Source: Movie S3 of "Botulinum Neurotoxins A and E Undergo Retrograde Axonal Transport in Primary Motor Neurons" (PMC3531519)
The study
The authors add fluorescent botulinum neurotoxins A and E, or only their receptor-binding fragments (HCA and HCE), to cultured primary spinal cord motor neurons and follow binding, uptake and what happens afterwards inside the cells, using fixed and live imaging.

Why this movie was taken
It is part of characterising the organelles that hold the fragment in axons. Living motor neurons were incubated for 30 min at 37°C with HCA (green) and Lysotracker Red (red, accumulates in acidic vesicles) in depolarising medium (60 mM KCl), then washed and filmed by time-lapse confocal microscopy at 37°C. One panel, both channels merged, shows a stretch of axon running horizontally; the cell body is out of view on the right. Frames are stated to be 4 s apart, played at 5 per second. No clock or scale bar is visible in the sample frames. Whether the neurons are rat or mouse is not stated for this movie.

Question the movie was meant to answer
Where are the HCA and Lysotracker signals relative to each other in the axon, and how does each behave over time?

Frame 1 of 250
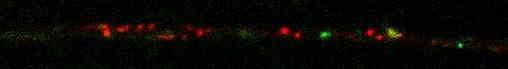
This axon belongs to a living motor neuron and works as a two-way transport line, with its cell body out of view to the right. Along its microtubules, kinesins generally carry cargo toward the terminals, while dynein brings endosomes, autophagosomes and signalling organelles back to the soma. HCA is the receptor-binding part of botulinum neurotoxin A, without its protease or translocation domain. In other work it binds polysialogangliosides and SV2, whose luminal domain is exposed when synaptic vesicles fuse, so high-potassium depolarisation promotes its uptake as the vesicle membrane is retrieved. Lysotracker accumulates where the vacuolar proton pump has acidified the lumen, as in late endosomes and lysosomes. The movie therefore asks whether HCA sits in acidic compartments, and whether the two travel together.

At the start, the two populations look largely separate. Many acidic organelles are strung along the axon, several in clusters, while only a few bright HCA puncta stand out, two of them with little Lysotracker. Those two carriers are probably near neutral or only weakly acidic. One larger HCA patch also has Lysotracker signal and abuts acidic organelles; it could be an acidified carrier or separate organelles too close to resolve. Fainter HCA along the axon may be surface-bound or in dim vesicles. One frame cannot show which are moving.

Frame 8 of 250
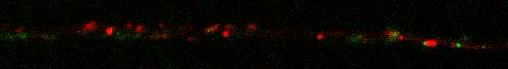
Over these 28 s the axon carries cargo mainly toward the cell body, probably by dynein. The larger HCA punctum with little Lysotracker runs somaward in long steps, passes the acidic cluster without stopping and is gone within four frames, probably out of view. The HCA in this carrier is therefore very likely internalised in a transport organelle that has not strongly acidified. The small HCA punctum nearer the soma stays put, either tethered, paused or still at the surface.

Acidic organelles also move somaward, but in a stop-and-go way: some advance, one distal organelle hardly shifts, and another parks partway along. Pauses like these could reflect tethering, obstacles or opposing kinesins. The mixed patch partly resolves into HCA beside Lysotracker, favouring adjacent organelles over one acidified carrier. Separation is not absolute: a Lysotracker-positive organelle leaving this region has HCA at its trailing edge, either in the same carrier, in a close neighbour, or offset by motion between channel scans.

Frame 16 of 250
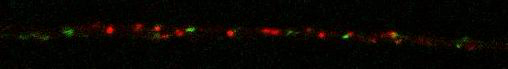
The axon is now sending a succession of HCA carriers toward the cell body, so the earlier one was not an isolated case. At least three move somaward. The lead carrier passes two parked acidic organelles, with both long and short steps, and a second draws level with the most distal parked one and then runs beyond it. Dynein is the likely motor. These carriers have little Lysotracker of their own for most of their run, and their brief contacts with acidic organelles look like overtaking rather than fusion. At the end the lead carrier touches a small acidic organelle just ahead, which was already there.

The acidic population is mixed: three organelles hold position throughout, while others creep somaward. The large one with HCA at its trailing edge keeps that pairing for one more step, but leaves without visible HCA, so stable co-transport remains unproven. It passes the small stationary HCA punctum without dislodging it, consistent with tethering or a surface location.

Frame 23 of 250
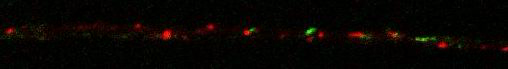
The axon keeps both traffics going toward the soma, and an acidic organelle parked since earlier in the movie now restarts. An HCA carrier draws against this most distal parked organelle and their signals partly overlap. In the next frame the acidic organelle has moved somaward, and it makes a second, similar step without visible HCA. That argues against fusion or lasting attachment. The restart could be a nudge, a change in motor engagement, or coincidence.

HCA carriers appear to take longer steps than this acidic organelle, although their close succession at 4 s sampling makes identities uncertain. Dynein probably drives both, with acidic organelles held back by more pauses or opposing motors. Two other parked organelles stay put, while one nearby creeps and then settles. The earlier contact between the lead carrier and an acidic organelle leaves no bright joint structure, supporting passing rather than fusion. A mixed patch nearer the soma stays in place with both signals, so proximity there remains unresolved.

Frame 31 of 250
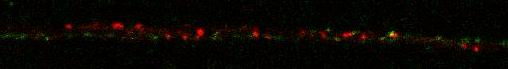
The axon clears its bright HCA carriers while acidic traffic continues. The last conspicuous carriers run somaward, leaving only a small punctum near the soma-side end by frame 26, and no comparable carrier follows from the distal side. HCA transport therefore comes in bursts here, perhaps reflecting uneven release of carriers from distal uptake sites.

Acidic organelles keep arriving distally and moving toward the soma. The large one that restarted shows the stop-and-go pattern clearly: one long step, then progressively shorter ones, then a halt. Such slowing could mean tethering or opposing motors. Others remain parked while some organelles pass them.

The mixed patch nearer the soma now keeps HCA and Lysotracker closely overlapped over many frames, making a stationary, acidified HCA compartment more plausible, though stacked organelles remain possible. An HCA carrier touched it and moved away. Its later HCA brightening coincides with brighter dim HCA along the axon, so a focus or detection change could explain it and delivery is unproven. The small stationary HCA punctum near the soma has meanwhile lost more than half of its starting signal without moving, probably through bleaching or focus.

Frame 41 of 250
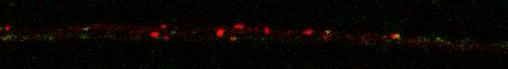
The axon sends one new bright HCA carrier toward the soma after a gap of several frames, so this traffic is intermittent rather than exhausted. The carrier has little Lysotracker signal and crosses most of the segment in about 20 s, roughly two to three times faster than the acidic organelles advancing behind it. It passes parked acidic organelles without dislodging them. The large halted one restarts only several frames later, after another acidic organelle has passed it, so HCA contact is not needed for a restart. Dynein could drive both classes, with acidic organelles held back by pauses, tethers or opposing kinesins.

The mixed patch now resolves into two parked neighbours: its HCA shifts from the distal to the soma side of the larger acidic organelle and stands clear of it in frame 38. Even then the HCA punctum shows Lysotracker signal of its own, proportionally more than the moving carriers do, so it may itself be a small, mildly acidic HCA compartment. The patch brightens in one frame as the carrier reaches it, then drops back to its earlier level with HCA still present. That favours overlap in passing, without evidence of lasting delivery.

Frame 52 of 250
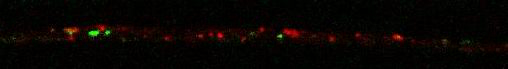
The axon resumes HCA traffic, with two carriers running somaward and a brighter group entering distally by frame 52, so delivery still comes in bursts. The lead carrier crosses the segment in regular long steps; its overlap with an acidic cluster is brief. It is faint when it emerges, so some Lysotracker of its own cannot be ruled out. The mixed patch brightens as this carrier arrives and dims afterwards, again favouring passing over delivery. The second carrier halts for about 8 s among acidic organelles, then restarts in shorter steps, still HCA-rich.

That pause, together with one acidic organelle that appears to run steadily to the soma-side edge at nearly the lead carrier's pace, softens my earlier speed contrast: the classes differ in how often they pause, probably while sharing dynein. Two large acidic organelles meet, separate briefly, then creep together as one elongated body, through clustering or possibly fusion. Among the new arrivals, an elongated patch carries both signals, so it could be acidified HCA cargo or crowded neighbours.

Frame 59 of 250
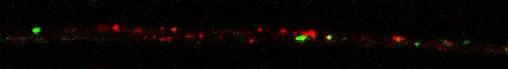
The axon moves its HCA burst toward the soma, and its brightest carrier now shows that these carriers stall too. It takes two long steps, then almost stops for about 12 s, and restarts to reach the large acidic cluster. It stays HCA-rich with little lasting Lysotracker signal, so neither the pause nor contact makes it detectably acidic. During the stall, an acidic organelle probably overtakes it, reinforcing that the two classes differ in pausing rather than in a fixed speed. Brief loss of dynein engagement or local crowding could explain the halt.

The smaller leading carrier moves more steadily. The mixed patch gains HCA as this carrier reaches it and loses it as HCA reappears on the soma side, again indicating passing. A following punctum alternates between HCA-rich and dual signal, leaving transient overlap or weak acidity possible. The distal elongated patch does not persist intact, favouring crowded neighbours over one acidified carrier. Another bright HCA carrier has just entered distally.

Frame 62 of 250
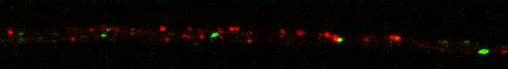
The axon now carries its HCA burst past the acidic cluster, and the carrier that had stalled there shows no lasting slowdown. It takes three long steps and nears the soma-side edge, still HCA-rich. On the way it overtakes the dual-signal punctum and crosses the mixed patch, which shows no clear HCA gain, so there is again no sign of delivery. The distal carrier also runs past acidic organelles, its last step the longest. One acidic organelle meanwhile advances by progressively shorter steps, probably through tethering or opposing motors acting against dynein.

The dual-signal punctum is the exception: it almost stops while the large acidic cluster moves up against it. It had both signals while clear of the cluster, looks mainly HCA just beside it, then shows overlap again. A weakly acidic carrier or a closely associated small acidic organelle could explain this; stable acidification is not established. The acidic cluster stretches into at least two bodies, so its earlier joining looks more like clustering than complete fusion.

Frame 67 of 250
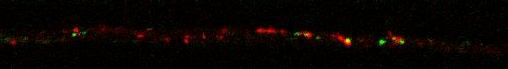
The axon's large acidic cluster now holds up a bright HCA carrier. This carrier approaches in progressively shorter steps, lies among the acidic bodies for about 8 s, and by frame 67 the HCA between them is gone while two HCA carriers flank the mixed patch farther somaward. One is probably the stalled carrier restarting, the other a dimmer carrier that ran past it. Crowding or a lapse in dynein engagement could cause this stall; delivery of HCA is not evident.

The dual-signal punctum hardly moves. Its HCA stood nearly clear of Lysotracker in frame 63, then overlapped again as the acidic body moved up against it. That favours a close neighbour over the weakly acidic carrier I considered, although the continuing overlap leaves prolonged docking or later fusion possible.

Acidic traffic remains stop-and-go: one organelle speeds up and joins a halted neighbour in an elongated row, probably clustering. The mixed patch had little HCA until these carriers arrived, again suggesting passing.

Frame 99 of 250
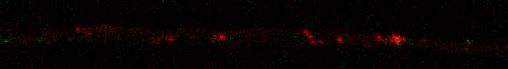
The axon keeps HCA carriers streaming somaward with only brief breaks until frame 95, and is then empty of bright ones. The dual-signal punctum ends its stall at once: by frame 68 HCA stands clear just ahead of the acidic body, and over the next four frames it reaches the mixed patch, pauses briefly and runs to the soma-side end, HCA-rich. This favours separation of close neighbours over the fusion I had left open. A large acidic body, probably the one left behind, runs out somaward about 20 s later. HCA overlaps it in frame 76 but trails it in 77, another overlap that does not last.

Two late carriers each cross most of the segment in 24-32 s, passing acidic organelles and the mixed patch with little Lysotracker. The large acidic cluster disperses, supporting reversible clustering. One bright acidic organelle enters and appears to cover half the segment in 36 s with hardly a pause, although a neighbour at a parking site blurs its identity near frame 95. Long halts are therefore not obligatory for acidic cargo.

The mixed patch stays parked, probably tethered. Between carriers it still holds weak HCA, which sinks to background by the end, so a little stationary HCA was there besides what passed. The original small HCA punctum near the soma has faded; a dimmer fixed neighbour remains.

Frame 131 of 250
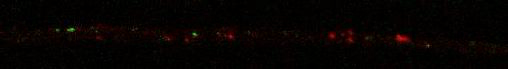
The axon renews its HCA traffic after a lull of more than a minute, so uptake sites farther out are still releasing carriers minutes into the recording. No bright carrier appears from frame 99 until 118. Then one HCA-rich carrier runs nearly the whole segment without a stop, reaching the soma-side edge by frame 127, about 36 s, in line with earlier dynein-like runs. It passes the long-parked acidic organelles one after another and keeps little Lysotracker of its own. Dimmer HCA puncta follow on the distal side by frame 131.

Acidic organelles differ mainly in mobility: several, including the mixed patch, barely move over about two minutes, probably through tethering, while a dim one creeps up to a parked neighbour and another catches up, regathering a cluster. One of the parked organelles begins to creep somaward only near the end.

The carrier overlaps the mixed patch in frame 125 and is beyond it in 126. The patch is then almost purely Lysotracker-positive, so this is passing without delivery, and any HCA it held earlier is no longer detectable. The remaining fixed HCA punctum near the soma fades toward background, possibly through bleaching or focus.

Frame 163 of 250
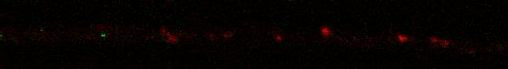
The axon runs another burst of HCA carriers somaward and then quietens, leaving only small puncta on the distal side by frame 163. One carrier crosses most of the segment within about 30 s. Another enters behind it, overlaps an arriving acidic organelle in one frame, then stops for about 8 s beside a parked acidic organelle and runs on, still HCA-rich. The parked organelle is left mainly Lysotracker-positive, so a prolonged stop beside an acidic organelle again transfers no detectable HCA. A later slowdown, just distal to the mixed patch, shows that carriers also brake away from direct contact.

Two exceptions carry both signals: a small distal punctum that hardly moves over frames 137-140, and another just soma-side of the mixed patch in frame 142. A minority of mildly acidic HCA compartments, or close neighbours, fits both.

One large acidic organelle shows how variable this transport can be: it enters distally, passes parked organelles, more than doubles its pace for a few steps around frames 148-150, then slows, makes one more jump and nearly halts. No HCA stays attached to it. Dynein engagement probably changes along the way, with tethers or opposing kinesins braking it. Another acidic organelle appears to reach the distal parked one by frame 163, probably clustering again. The fixed HCA punctum near the soma is no longer distinguishable, so bleaching may also be dimming some carriers.

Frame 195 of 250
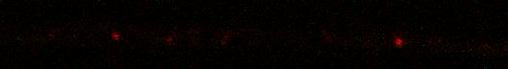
The axon sends another burst of HCA carriers somaward. By frame 168 at least five HCA puncta occupy its distal half, and in frame 171 three run close together in a row, so bunching persists during transport. In frame 174 HCA overlaps the parked acidic organelle nearest the soma, and one frame later a bright HCA carrier is well beyond it with little Lysotracker. A second carrier passes the same organelle around frame 178, leaving it mainly Lysotracker-positive. This fits passing rather than delivery. From about frame 185 only faint puncta remain, and no bright HCA carrier is present at frame 195.

The large acidic organelle that had nearly halted holds still until about frame 170, then creeps somaward and gathers with a second acidic body just short of the parked one. An HCA carrier lies close behind them at frame 184 but clearly separate. In frame 187 one of the two closes on the parked organelle, and by frame 193 the other has followed; no bright acidic body emerges on the soma side. Joining or close stacking at the parked site is therefore more likely than departure.

Two acidic organelles remain parked throughout, probably tethered, while new ones still enter distally, so acidic traffic continues between HCA bursts.

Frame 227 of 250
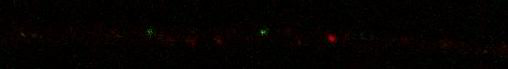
The axon continues sending HCA carriers toward the soma, but its acidic traffic now shows a sustained reversal. The long-parked organelle nearest the soma briefly appears elongated, then from frame 203 moves distally in almost every frame, with a pause of about 8 s, and by frame 214 has covered about a fifth of the segment before stopping. A dim acidic spot remains where it had been, probably the neighbour that made it look elongated. Kinesin probably outpulls dynein here, so its presumed tether was releasable; this supports the opposing motors I had inferred for the pauses.

A bright acidic organelle enters distally, runs evenly up to the distal parked one, slows, then advances to meet the reversed organelle in frames 220-223. They part without lasting fusion: the bright one continues somaward, while from frame 223 a dim acidic organelle runs distally from near the meeting point. It is probably the reversed organelle passing the other way, although signal beside the bright body in frame 223 leaves identity open.

New HCA carriers stay largely free of Lysotracker. One overtakes the reversing organelle around frames 210-212 and leaves it HCA-free. Another touches it at frame 216, and no evident HCA remains by 222, again favouring passing over delivery.

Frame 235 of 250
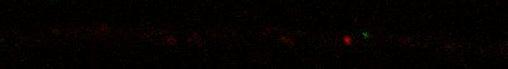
The axon moves two HCA carriers somaward past the bright acidic organelle that came through the earlier meeting, and that organelle barely joins in. It creeps only about one short carrier step over the whole 32 s, while the leading carrier runs past it within two frames and is far toward the soma by frame 230. The trailing carrier starts with short steps, then runs at roughly half the leader's pace, and is probably the HCA punctum just ahead of the organelle at frame 235. No HCA remains on the organelle, again favouring passing over delivery. HCA carriers therefore differ in speed even between pauses, perhaps through motor number or activity.

The dim acidic organelle that left the meeting point keeps moving distally, reaches a parked dim neighbour by frame 229 and stops with it, while that neighbour and another parked one hold their places. Kinesin-driven transport followed by clustering fits better than a shift of the axon, which would have displaced all of them. A second dim acidic spot marks the site of the earlier meeting. A faint distal arrival shows both signals at frame 231, then mainly Lysotracker; a weakly acidic carrier or close neighbours both fit.

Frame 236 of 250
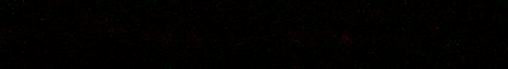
The axon shows no identifiable change in its traffic over this step. Lysotracker and HCA signals drop together along its whole length within one 4 s frame, and the faint haze outside the axon falls too, which points to a recording change such as detection or focus. Simultaneous loss of acidity and of a protein label by every organelle is very unlikely, and photobleaching would normally be more gradual.

The bright acidic organelle is still faintly detectable where it was at frame 235, and weak Lysotracker traces remain near the two dim acidic neighbours farther distal. These organelles have therefore probably not moved or lost their proton gradients. The HCA carrier just ahead of the bright organelle can no longer be distinguished, but at this signal level that says nothing about whether it ran on, stopped or delivered cargo. The earlier reading stands: HCA carriers mostly pass acidic organelles, without evidence of lasting delivery in this segment.

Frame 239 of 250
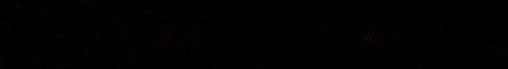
The axon probably still carries acidic traffic somaward, although recording is so dim that only its strongest Lysotracker signals can be followed. The bright acidic organelle holds through frame 237, while a separate acidic patch appears just ahead of it. By frame 239 its former place is empty and Lysotracker signal lies near that patch. Either the organelle restarted and advanced to meet it, a dynein-like step after its long creep, or its signal dropped below detection and only the patch remains. The gap and compression at this signal level leave identity open.

Farther distal, weak acidic signal stays close to the two dim neighbours, with no shift large enough to trust, so they are probably still parked. Lysotracker persisting in discrete spots fits retained proton gradients and a recording-related loss of brightness. No HCA carrier can be identified, so this interval adds nothing about HCA passing or delivery.

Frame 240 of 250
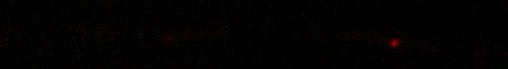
The axon's bright acidic organelle probably advances toward the soma. A single compact Lysotracker body now lies about one-twentieth of the segment beyond where the acidic signal was at frame 239, and no comparable body remains there. This supports the restart I considered last time over simple loss of detection. Dynein is the likely motor, re-engaging after the long creep. Even as a single 4 s step, this would be well below the pace of the fastest HCA carriers. Because compression at this low brightness may have hidden earlier movement, the shift could have built up over several frames, and a different organelle is not excluded.

The body's sudden brightening is not evidence of stronger acidification, since image updating probably changed too. Farther distal, weak Lysotracker signal stays in place, so a parked organelle there probably remains tethered. No HCA carrier can be identified, leaving the relationship between the two cargoes untested here.

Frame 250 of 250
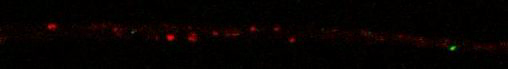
The axon's bright acidic organelle ends its long creep with a sustained somaward run, leaving view after frame 245. Its last steps nearly match those of the HCA carrier behind it, so dynein can drive acidic cargo almost as fast once engaged. Two dim acidic organelles also run in tandem past a parked one at a similar pace. Another enters distally and halts, while two others stay parked, probably tethered, one of them at the site where the two acidic organelles met earlier.

The HCA carrier passes several acidic organelles and remains HCA-rich to the end. Its step between frames 247 and 248 is about twice its others but within the range of earlier carriers, so a real burst of movement is likely. A fainter punctum, first still and then running somaward, carries both signals from frame 242 through 248. A second faint dual-signal punctum shows up in frame 245. Travelling together over such a distance fits a weakly acidic minority of HCA compartments, though inseparable neighbours remain possible.

Both labels return in discrete organelles, and long-parked ones now show far stronger Lysotracker signal than just before the dimming. The loss was therefore a recording effect, and part of the gradual dimming before it was probably focus or detection rather than loss of acidity. Weak Lysotracker in HCA carriers could have been missed then. Overall, HCA travels mainly in carriers without strong acidification, and no lasting transfer to acidic organelles is evident here.

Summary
This motor axon carries two cargo populations mainly toward the soma, probably by dynein: HCA carriers and Lysotracker-positive acidic organelles. Over about 16.6 min, HCA carriers came in bursts separated by lulls. They ran from the start to about 1.7 min, again at 2.2-2.7 min and, with short breaks, from 2.8 to 6.3 min, most densely at 3.4-5.4 min. No bright carrier passed from about 6.3 to 7.8 min; further bursts followed to the end. Unobstructed carriers crossed most of the segment in about 25-40 s, and some stalled for roughly 8-12 s, often beside acidic organelles.

Acidic organelles mixed runs, creeping and long parking, probably through tethers or opposing kinesins. They clustered and dispersed reversibly. One that had been parked reversed at about 13.5-14.2 min, met another coming the other way, and probably continued distally as that one went on. A large one ended its creep with a fast somaward run at about 16 min, so acidic cargo can nearly match HCA carriers.

HCA faded gradually over the movie, and both signals dropped together from frame 236 and later recovered in discrete organelles, Lysotracker more strongly than just before. The sudden dimming was a recording effect, and weak signals before it may have been missed.

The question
The movie answers this partly: clearly for the bright HCA carriers, less so for faint ones. HCA and Lysotracker mostly occupy separate organelles, so HCA travels mainly in carriers without strong acidification. Separate signals are plain in frames 1, 227 and 250. Frames 34-40 and 118-127 show carriers passing parked acidic organelles, and frames 59-68 and 138-141 show stalling and contact followed by departure, without lasting HCA transfer. HCA carriers move somaward in bursts with few pauses; acidic organelles stop and go, park or occasionally reverse.

Overlap is the exception. Most moving overlaps resolved within a frame or a few frames. The mixed patch held a stationary HCA spot for about six minutes; it showed Lysotracker signal of its own when it stood clear of its neighbour, then faded. Small puncta in frames 137-140 and 242-248 also carried both signals. A weakly acidic minority is therefore likely, though unresolved neighbours remain possible. Lysotracker cannot measure exact pH, and one axon cannot establish proportions.

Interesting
1. HCA carriers arrive in bursts. Distal uptake sites might release them in batches, or local traffic might bunch them. I am fairly sure of the bursts, unsure of the cause. Filming terminals and axon together, with controlled stimulation, would separate these.

2. Acidic organelles restart after long halts, and one parked for over 13 min reversed. This suggests releasable tethers or a shifting dynein-kinesin balance. Confidence is high for halting, restarting and the reversal itself, moderate that the reversed organelle kept going distally after its encounter. Faster imaging with photoactivated single organelles, plus acute motor inhibition or syntaphilin-like tether candidates tested by knockdown, would help.

3. HCA carriers stall beside acidic clusters, then leave still HCA-rich. Clusters may obstruct traffic physically, or contact may be brief docking without fusion. The stalls are visible, but the cause is a guess, and other carriers pass freely. Super-resolution or correlative electron microscopy could show contact, and a content-mixing assay could test fusion; comparing pause rates at and away from clusters would test obstruction.

